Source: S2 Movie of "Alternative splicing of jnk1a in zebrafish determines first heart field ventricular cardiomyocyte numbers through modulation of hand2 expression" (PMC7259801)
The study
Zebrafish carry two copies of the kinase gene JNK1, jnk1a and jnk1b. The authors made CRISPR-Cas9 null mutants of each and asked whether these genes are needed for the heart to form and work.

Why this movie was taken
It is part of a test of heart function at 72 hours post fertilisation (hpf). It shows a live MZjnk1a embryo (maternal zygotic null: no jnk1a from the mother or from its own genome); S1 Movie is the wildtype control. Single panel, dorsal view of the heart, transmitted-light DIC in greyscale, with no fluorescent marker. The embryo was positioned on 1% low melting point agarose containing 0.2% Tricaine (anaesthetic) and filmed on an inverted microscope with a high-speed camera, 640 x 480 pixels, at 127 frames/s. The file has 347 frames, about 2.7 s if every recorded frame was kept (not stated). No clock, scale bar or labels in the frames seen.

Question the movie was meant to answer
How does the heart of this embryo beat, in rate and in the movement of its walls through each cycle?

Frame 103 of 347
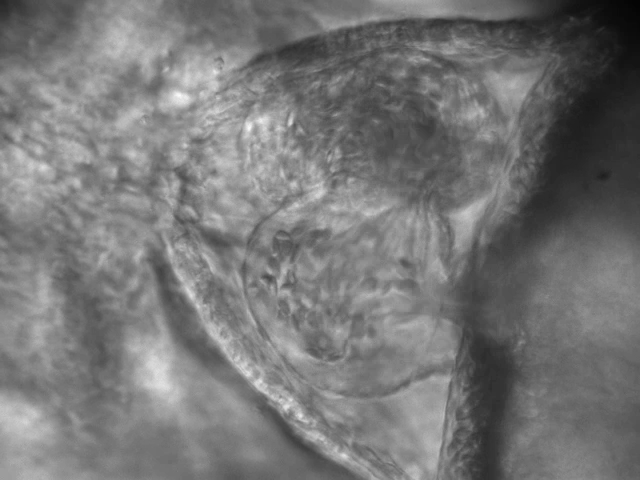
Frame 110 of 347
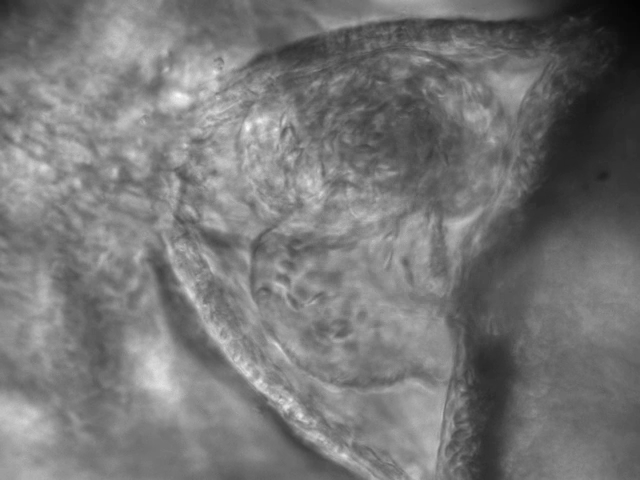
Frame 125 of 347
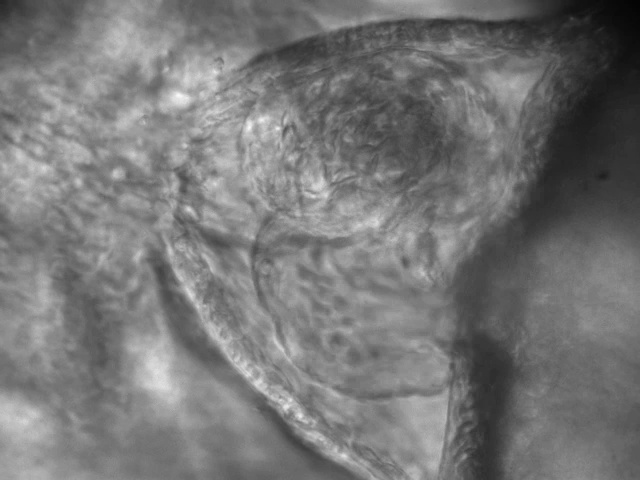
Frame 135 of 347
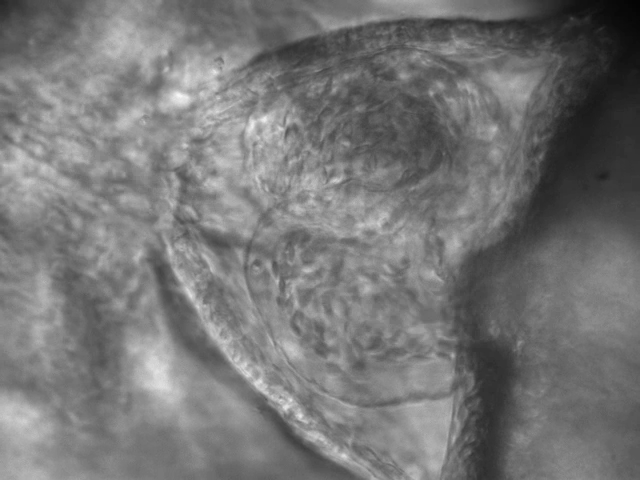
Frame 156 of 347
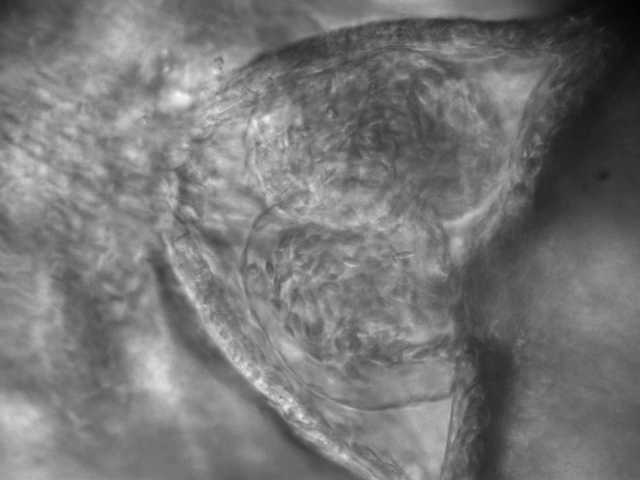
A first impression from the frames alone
A sharply bounded, cell-free zone widens as the atrium contracts. Seen: in diastole a thin clear strip separates red cells from the far-end wall. In each atrial systole (frames 99-110, 214-221, 331-347) the clear zone becomes broad and smooth. By frame 347 a slanting edge running from mid-atrium to the inlet bounds it, while red cells remain on the free-wall side. Known: matrix (cardiac jelly) lies between endocardium and myocardium in the embryonic atrium and can be regionally uneven. Inference: the endocardium may be lifted off a local jelly pad that thickens as the muscle shortens, which could steer blood toward the canal. Red-cell-free plasma or an obliquely sectioned wall would look similar. The notes discuss the diastolic strip but not its widening in systole.

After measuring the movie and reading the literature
Atrial cell-free zone widens, but is not stretched
In one beating mutant zebrafish heart a clear zone beside the atrial wall looks wider in each of three contractions, but tracking shows that the clear layer itself is not stretched thicker, so the widening is more likely other tissue or emptied chamber coming into view than a swelling gel.

First, what came out against the proposal. If a gel pad thickens as the muscle shortens, material inside it must spread away from the wall. Points followed from end-diastole to mid-systole did not spread: those 32 px above the wall ended at 27-32 px in 3 of 3 beats. The same tracking recovers an imposed 1.2- or 1.4-fold stretch. The texture changes during systole and beat 3 tracks less well, so this is strong but not final. Endocardial labelling, matrix labelling and through-plane imaging, which the claim also needs, cannot be done on this file.

What is seen. In one MZjnk1a embryo, a strip without red cells lies against the yolk-side far wall of the atrium. In 3 of 3 systoles it gives way to a broad, smooth zone with a bright edge. Measured from where blood motion begins, width rises from 41-44 to 59-68 px at x 390-410 and from 39-46 to 45-57 px at x 415-435. It does not rise consistently at x 365-385 (2 of 3 beats) and falls at x 340-360 (0 of 3). The effect is local to the inlet side.

The diastolic strip is a fixed layer: its motion is no greater than that of the pericardial space, and its texture returns from beat to beat. In systole, repeating texture reaches about 55-78 px on the inlet side, with one failing pair of three at x 410-440 in mid-systole. Since the strip did not stretch, the extra repeating texture is best read as other tissue entering the plane, such as obliquely curved wall, while blood leaves. That cause is inferred and untested.

The wildtype embryo has a similar fixed layer in 3 of 3 beats. Its zone is not wider at systolic onset in 2 of 3 beat pairs and is wider shortly after, when the atrium is emptying. Nothing here supports a mutant effect.

The source paper discusses only ventricular function in the passages read. Fig 5I shows an unremarked pale region in the matching part of the mutant atrium, whose nuclei fit tangential wall or matrix.

A regional atrial matrix layer at 72 hpf is already known from arrested, labelled hearts (PMC11778784), and systolic thickening of jelly from tubular hearts (PMC6463132). What remains is an apparent widening in 3 of 3 beats of one mutant. Gated light-sheet imaging with endocardial, muscle and hyaluronan labels would settle it.

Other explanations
(a) Jelly pad thickening as muscle shortens (the first reader's view): about 20%. For: known mechanism in tubular hearts (PMC6463132); fixed layer; bright inner edge. Against: the strain test, 3 of 3 beats; no widening at x 335-370. It survives only if the tracker follows a static out-of-plane pattern, or if only the layer above 32 px thickens.
(b) Red-cell-free plasma left as cells are swept out: about 15% for the extra width. For: blood leaves here, and widening coincides with it. Against: the extra zone repeats its texture between beats at r 0.8-0.95 in early systole; plasma seen in front of or behind fixed wall would still allow this, so (b) overlaps the best explanation. For the diastolic strip plasma is unlikely (activity at background).
(c) Compression or focus artefact: about 5%. Keyframe spikes about every 24 frames do not follow the beat.
(d) jnk1a effect: no support, one embryo each, layer present in both.
(e) Steering of blood toward the canal: not tested.

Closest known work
Nearest: PMC11778784 (passages read): 72-74 hpf zebrafish, atrial matrix still regional, thickened on the dorsal face. Same: stage, chamber, one-sided layer. Differs: labelled, 3D, hearts arrested and relaxed.
PMC8752364 (passages read): atrial matrix thicker on the left throughout the cardiac cycle at 26 hpf, kept at 50 hpf. Differs: earlier; no phase-dependent thickness in the passages read.
PMC6463132 (passages read): review, jelly thickest at end-systole in tubular hearts. Same: the mechanism proposed. Differs: mainly ventricular tube; my strain test does not show it here.
PMC11266798 (passages read): atrial matrix volume falls 50-98 hpf; development, not the beat.
Left as new: only the apparent widening over the beat, whose cause is unproven.

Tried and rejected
My own first reading, a pad thickening 1.3-1.5 fold, was withdrawn after the strain test. Stretch matching by correlation: uninformative. Late-systolic flow edge: undefined. Control late-systolic width: ambiguous. Plasma for the diastolic strip: rejected by stillness and repeat texture. Mutant-only effect: rejected. No micron scale or heart rate taken from the file.

